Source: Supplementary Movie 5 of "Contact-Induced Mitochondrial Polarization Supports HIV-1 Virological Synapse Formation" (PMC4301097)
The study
The authors use fixed and live-cell imaging to examine how the inside of an HIV-1-infected CD4 T cell is organised when it meets an uninfected CD4 T cell, and what controls this.

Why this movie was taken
It is a live example using human primary CD4 T cells infected with replication-competent HIV-1 carrying Gag-GFP, mixed with uninfected autologous CD4 T cells. No drug is described. Red is MitoTracker (mitochondria); green is Gag-GFP, the viral structural protein, present only in infected cells. Uninfected target cells are unlabelled. Grey lines outline cells. Single panel; each image is a maximum intensity projection through the depth, one every 2 min at 37°C. The first frame carries a label for the red channel; the last usable frame is stamped 24 min. Scale bar 5 µm.

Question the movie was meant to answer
Where are mitochondria and Gag in the infected cell over time, and does their distribution relate to contact with another cell?

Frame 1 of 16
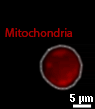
A primary human CD4 T cell productively infected with HIV-1 builds new virus from Gag, which assembles at the plasma membrane. When such a cell meets an uninfected CD4 T cell, earlier work shows that viral Env binding CD4 on the target can organise a virological synapse, where Gag and Env gather and virus passes across a narrow gap. In immune synapses, T cells also move their microtubule-organising centre and mitochondria toward the contact, where mitochondria can supply ATP and buffer calcium. The experiment asks whether an infected cell polarises its mitochondria and Gag in the same way when it touches a target.

For now one outlined cell stands alone, rounded and about 12 µm across, with no partner and no obvious leading edge or uropod. Its mitochondria lie mostly in the peripheral cytoplasm: the largest MitoTracker mass forms a crescent along one side, with smaller clusters at the opposite pole and on a flank. The dimmer middle is probably the nucleus, which fills most of a T cell, with haze from mitochondria above and below it in the projection. So the mitochondria are uneven before any visible contact, a baseline to remember. No Gag-GFP is evident, but this labelled opening frame may show only the mitochondrial channel, so infection cannot be judged yet.

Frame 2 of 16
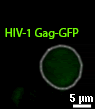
The cell is probably making Gag but has not gathered it at any one site. The outline is identical to the opening frame, so this looks like the same moment shown in the Gag-GFP channel. It confirms that the missing Gag signal there was a display choice and gives no evidence of change over time.

Gag-GFP is dim and spread through the cell, without a bright rim, puncta or cap. That fits a mostly cytosolic pool of Gag, with little assembly into dense membrane lattices, though small clusters would be hard to see at this brightness. Gag is slightly stronger beside the largest mitochondrial mass, perhaps because cytoplasm is thicker there beside the nucleus; bleed-through or autofluorescence could also contribute to so weak a signal.

A faint Gag-positive patch lies several micrometres away, without an outline. It could be part of another infected cell or shed material, and it does not establish a contact.

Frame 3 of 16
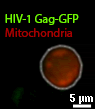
The infected cell has not visibly changed: its outline and mitochondria match the opening view, so this is most likely the same moment with both channels merged. It completes the baseline of a cell with no visible contact, in which the mitochondria are already unevenly placed while Gag remains diffuse.

The slightly stronger Gag lies over the main mitochondrial crescent. That overlap is weak evidence of any association, because the projection stacks everything through the cell's depth. Gag is made in the cytosol and assembles at the plasma membrane, so both probably just occupy the thicker cytoplasm beside the nucleus. Bleed-through is a weaker explanation, since MitoTracker-bright neighbours in a companion movie with the same two labels show almost no Gag signal.

The distant Gag-positive patch has no detectable MitoTracker signal. This makes an intact, similarly stained infected cell less likely and favours shed material or a thin cell fragment, though a cell edge lacking mitochondria is still possible.

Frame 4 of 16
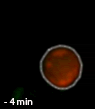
The infected cell has not changed: its outline, its uneven mitochondria and its diffuse Gag match the preceding views, so all four probably show one moment. The clock now dates that moment to −4 min. Zero is not defined here, but it most likely marks first contact with a target, which would make this a true pre-contact state.

That matters for reading what follows. The largest mitochondrial mass already sits against one side of the cell, so mitochondria found near a later contact could mean either that they moved there or that the target happened to touch that side. Only a shift relative to this starting arrangement would support contact-driven polarisation. Because uninfected targets carry no label, the absence of a partner rests on the authors' outlines and the negative time, and a nearby target without an outline would be invisible.

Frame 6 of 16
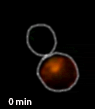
The infected cell now touches an unlabelled target, and its mitochondria and Gag have become concentrated in the half facing that contact. This fits zero as first visible contact. The original mitochondrial crescent lay on the far side, so the target did not simply land beside it: this half held roughly 40% of the MitoTracker signal at −4 min and now holds about 75%.

The change may not begin with contact, though. At −2 min the crescent had weakened, the signal was split about evenly, and the brightest cluster already lay in the half that would meet the target. Another cell carrying both Gag and MitoTracker, probably also infected, was about 9 µm away in that image and is gone by 0 min, so unseen contacts are possible. Motors on microtubules could move mitochondria this far in minutes, probably toward a reorienting microtubule-organising centre; rolling of the whole cell could also explain the order. Both labels dim overall between the two images, so a change of focus or brightness may exaggerate how empty the far pole looks.

Gag-GFP overlaps the mitochondrial mass, with a faint extension toward the target, but forms no bright cap. The mass sits about 4 µm inside the cell, so this suggests early polarisation, without showing an assembled synapse or virus transfer.

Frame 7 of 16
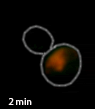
The infected cell keeps its hold on the target, and its mitochondria stay polarised toward it. They now form a broad block facing the junction: the contact-facing half holds about 86% of the MitoTracker signal, up from 75%, and the third nearest the target holds more than half. The weak signal along the far and side edges has largely gone, although overall dimming may have hidden some of it.

The pair pivoted by about 16° between images and their centres drew roughly 0.7 µm closer, yet the mitochondrial mass still points almost straight at the junction. The polarity therefore followed the contact, either because organelles were repositioned or because the infected cell turned as one body with it. Keeping hold through such a pivot suggests adhesion, perhaps through Env–CD4 binding and integrins.

The mitochondria have not moved clearly closer: the centre of the mass stays about 3.6 µm from the junction. They may be gathered around a microtubule-organising centre on this side, with the nucleus in the dim rear half, but neither is labelled.

Gag-GFP still overlaps the mass, though its peak is weaker, with faint haze elsewhere and beside the contact. Without a distinct cap, Gag assembly at the junction is not established.

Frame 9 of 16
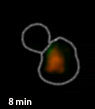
The infected cell now has its first distinct Gag accumulation at the junction: by 8 min a small Gag-GFP patch sits about 1 µm from the contact, ahead of the mitochondria. At 6 min, the first image after 2 min, Gag was brighter throughout the mitochondrial region, with no separate patch. That brightening had faded by 8 min, so it may be a focus or intensity fluctuation rather than new Gag. The patch fits Gag being recruited to, or assembling at, the facing membrane, perhaps stabilised by Env–CD4 binding, but one time point cannot establish a lasting synapse.

The contact widened from roughly 2.5 to 3.5 µm by 6 min and mostly held, while the infected cell lost its round shape, suggesting firmer adhesion and actin remodelling. Its mitochondria form a wedge with a narrow front, but the bulk has drawn back slightly, from about 3.6 to 4.4 µm behind the junction, and the share of MitoTracker signal in the third nearest the target has fallen from over half to about one third. Gag and mitochondria are therefore beginning to separate as Gag gathers at the front. The faint signal over the target hardly changes and is not evidence of virus transfer.

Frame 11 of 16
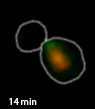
The infected cell is keeping Gag at the junction and concentrating it there, so the 8 min patch is less likely to be a one-image fluctuation and may be an early virological synapse. At 12 min, the next image in the series, Gag lies in two weak areas just inside the contact; by 14 min it forms one larger, brighter cap behind the junction. Gag haze also rises across the cell, so a focus or intensity change may add to this, but the cap stands out well above it. Gag may be captured and assembled at the facing membrane, or moved laterally along it, with Env–CD4 binding holding it.

The infected cell has stretched along the line to its partner, and its mitochondria form a column along roughly the same direction. As the cell lengthens, the column falls back: its centre goes from about 4.4 µm behind the junction at 8 min to 6 µm at 14 min, although it stays in the front half of the cell. Gag therefore takes over the junction while the mitochondria are left behind it, so the two need not travel together. The contact narrows to about 2 µm, so the earlier widening was not lasting, though Gag polarity persists. No clear Gag spot appears in the target.

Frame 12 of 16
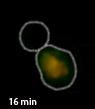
The infected cell has lost its compact Gag cap at the junction within two minutes, although it still holds the target. Gag-GFP near the contact drops by about a third while the rest of the cell brightens by a similar fraction, so Gag now spreads through the front half and follows the mitochondria.

The cap may have dispersed, with mobile Gag leaving the facing membrane. Alternatively, the infected cell may have rolled: the pair pivoted by about 18° between these two images and the infected cell's outline changed, which could project Gag over the mitochondria. A focus change could also blur a small cap. Virus transfer is a poor explanation, since no clear Gag spot appears in the target.

The mitochondria also lose some of their bias. Their dimmer, irregular mass still avoids the rear of the cell, but its centre stays about 6 µm from the junction, and the contact-facing half holds only about 60% of the MitoTracker signal, down from 68%. Some mitochondrial asymmetry therefore remains without a visible Gag cap, but it is weak; the microtubule array that might maintain it is unlabelled.

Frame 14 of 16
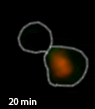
The infected cell again concentrates Gag at the junction, so its Gag polarity toward the target outlasted the apparent loss at 16 min. A distinct Gag-GFP patch is back just inside the contact by 18 min, and a weaker rim remains at 20 min. That speed makes me doubt full dispersal: a single HIV-1 particle takes about 8–9 min to assemble [PMC2766258], so rolling or focus may simply have hidden the cap. The pair has also pivoted part of the way back, which fits. Existing patches could instead have slid along the membrane, as Gag patches can in T cells [PMC2965768]. By 20 min Gag has dimmed across the whole cell, and the region near the junction remains about 1.4 times as bright as the rest, so the weaker rim need not mean loss or transfer. No clear Gag spot appears in the target.

The mitochondria remain behind Gag but point less directly at the junction, with the centre of their mass roughly 50° off that line at 18 min and 35° at 20 min. The third of the cell nearest the target now holds only about a quarter of the MitoTracker signal, close to its share of the area; the rear third still holds little. What remains is avoidance of the far side more than gathering at the contact. The contact narrows to roughly 1 µm and then partly widens, suggesting that adhesion, probably through Env–CD4 and integrins, holds while actin reshapes both cells.

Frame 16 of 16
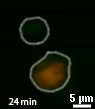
The infected cell has let go of its target and is losing its polarity. The cells separate between 20 and 22 min, after about 20 min of contact, and the gap grows from roughly 2.7 to 3.6 µm. Adhesion probably failed as actin pulled the edges apart, and the target rounds up.

With the contact gone, Gag no longer forms a patch facing the target and overlaps the mitochondria closely. The mitochondria now spread broadly and nearly reach the far edge: the half facing the target holds about two thirds of the MitoTracker signal at 20 min, half at 22 min and 40% at 24 min. The microtubule array may have lost its orientation, though rolling could contribute. The bias had already weakened before release, so separation completes a decline rather than starting it. Together with the shift around first contact, this supports contact-linked polarity in this one cell, without proving cause.

Gag in the patch may have dispersed, or some may have left as virus, but the target gains no distinct spot. Its diffuse signal rises above its surroundings at 24 min, but the background and the dimmest parts of the infected cell rise in the same image, so a brightness change probably reveals autofluorescence; a small diffuse transfer cannot be excluded. A small point toward the target at 24 min appears only after separation, so it may be a new protrusion or an unseen tether.

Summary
An HIV-1-infected T cell can use adhesion to an uninfected T cell as a cue to orient its interior. Known work shows that Env–CD4 binding can gather Gag at the facing membrane, and that the microtubule-organising centre and mitochondria of infected cells turn toward the contact [PMC3164651]; neither Env nor microtubules are labelled here. At −4 min the infected cell was rounded, with mitochondria spread unevenly around its edge and Gag diffuse. By −2 min the mitochondria were already shifting, and they gathered in the target-facing half at first contact (0 min), most strongly at 2 min. Gag lagged: a patch appeared at the junction by 8 min, grew into a cap by 14 min, was not visible at 16 min, returned at 18 min and was a weak rim at 20 min. Meanwhile the mitochondria slipped back, from about 3.6 to 6 µm behind the junction, as the infected cell lengthened. Between 20 and 22 min the cells separated; by 24 min the mitochondria were broadly spread and no Gag faced the target. No distinct Gag spot appeared in the target.

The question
The movie answers partly. The half facing the target held roughly 40% of the MitoTracker signal before contact (frame 4), 75–86% early in contact (frames 6 and 7), 60–68% later in contact (frames 10–14), and 40% after separation (frame 16). Mitochondrial distribution therefore tracks contact, but gathering near the junction is an early peak that fades, leaving mainly a sparse rear. Gag started diffuse, mostly overlapped the mitochondria, and formed a separate patch at the junction only intermittently (frames 9–11, 13 and 14; not 12). The companion movies support the link: a second infected primary cell keeps its mitochondria toward the target from 2 to 24 min and loses this on separation, whereas a cell making only brief touches never polarises. Cause is still not shown: this is one cell pair, the shift began before visible contact (frame 5), and rolling, projection and brightness changes remain alternatives. Virus transfer is not demonstrated.

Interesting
First, mitochondria began moving by −2 min, before the outlines touched. The infected cell may have sensed the target through a fine protrusion, met the other Gag-positive cell that passed about 9 µm away, or already been migrating or rolling. I am unsure. Labelling both membranes and the centrosome, and imaging every few seconds, would separate these.

Second, Gag and mitochondria peaked at different times: mitochondria near the contact at 0–2 min, Gag at the junction from 8 min, while the mitochondria were drawing back. Mitochondria may help set up the contact rather than remain at it, but cell stretching alone could widen the distance. The Gag cap also vanished and returned within about 4 min, as the pair pivoted and partly pivoted back, so rolling is a strong alternative to dispersal. My confidence is moderate for the order and low for Gag dynamics. Fast volumetric imaging with photoactivatable Gag, with and without microtubule disruption, would test this.

Third, the cells parted after about 20 min without visible transfer, once the mitochondrial bias had already weakened. Fading polarity may accompany a failing contact, or the narrowing contact may have stopped maintaining it. I am moderately confident of the association, not its direction. Releasing contacts with CD4- or integrin-blocking antibodies, and then measuring mitochondrial recovery and target infection across many pairs, would test both.

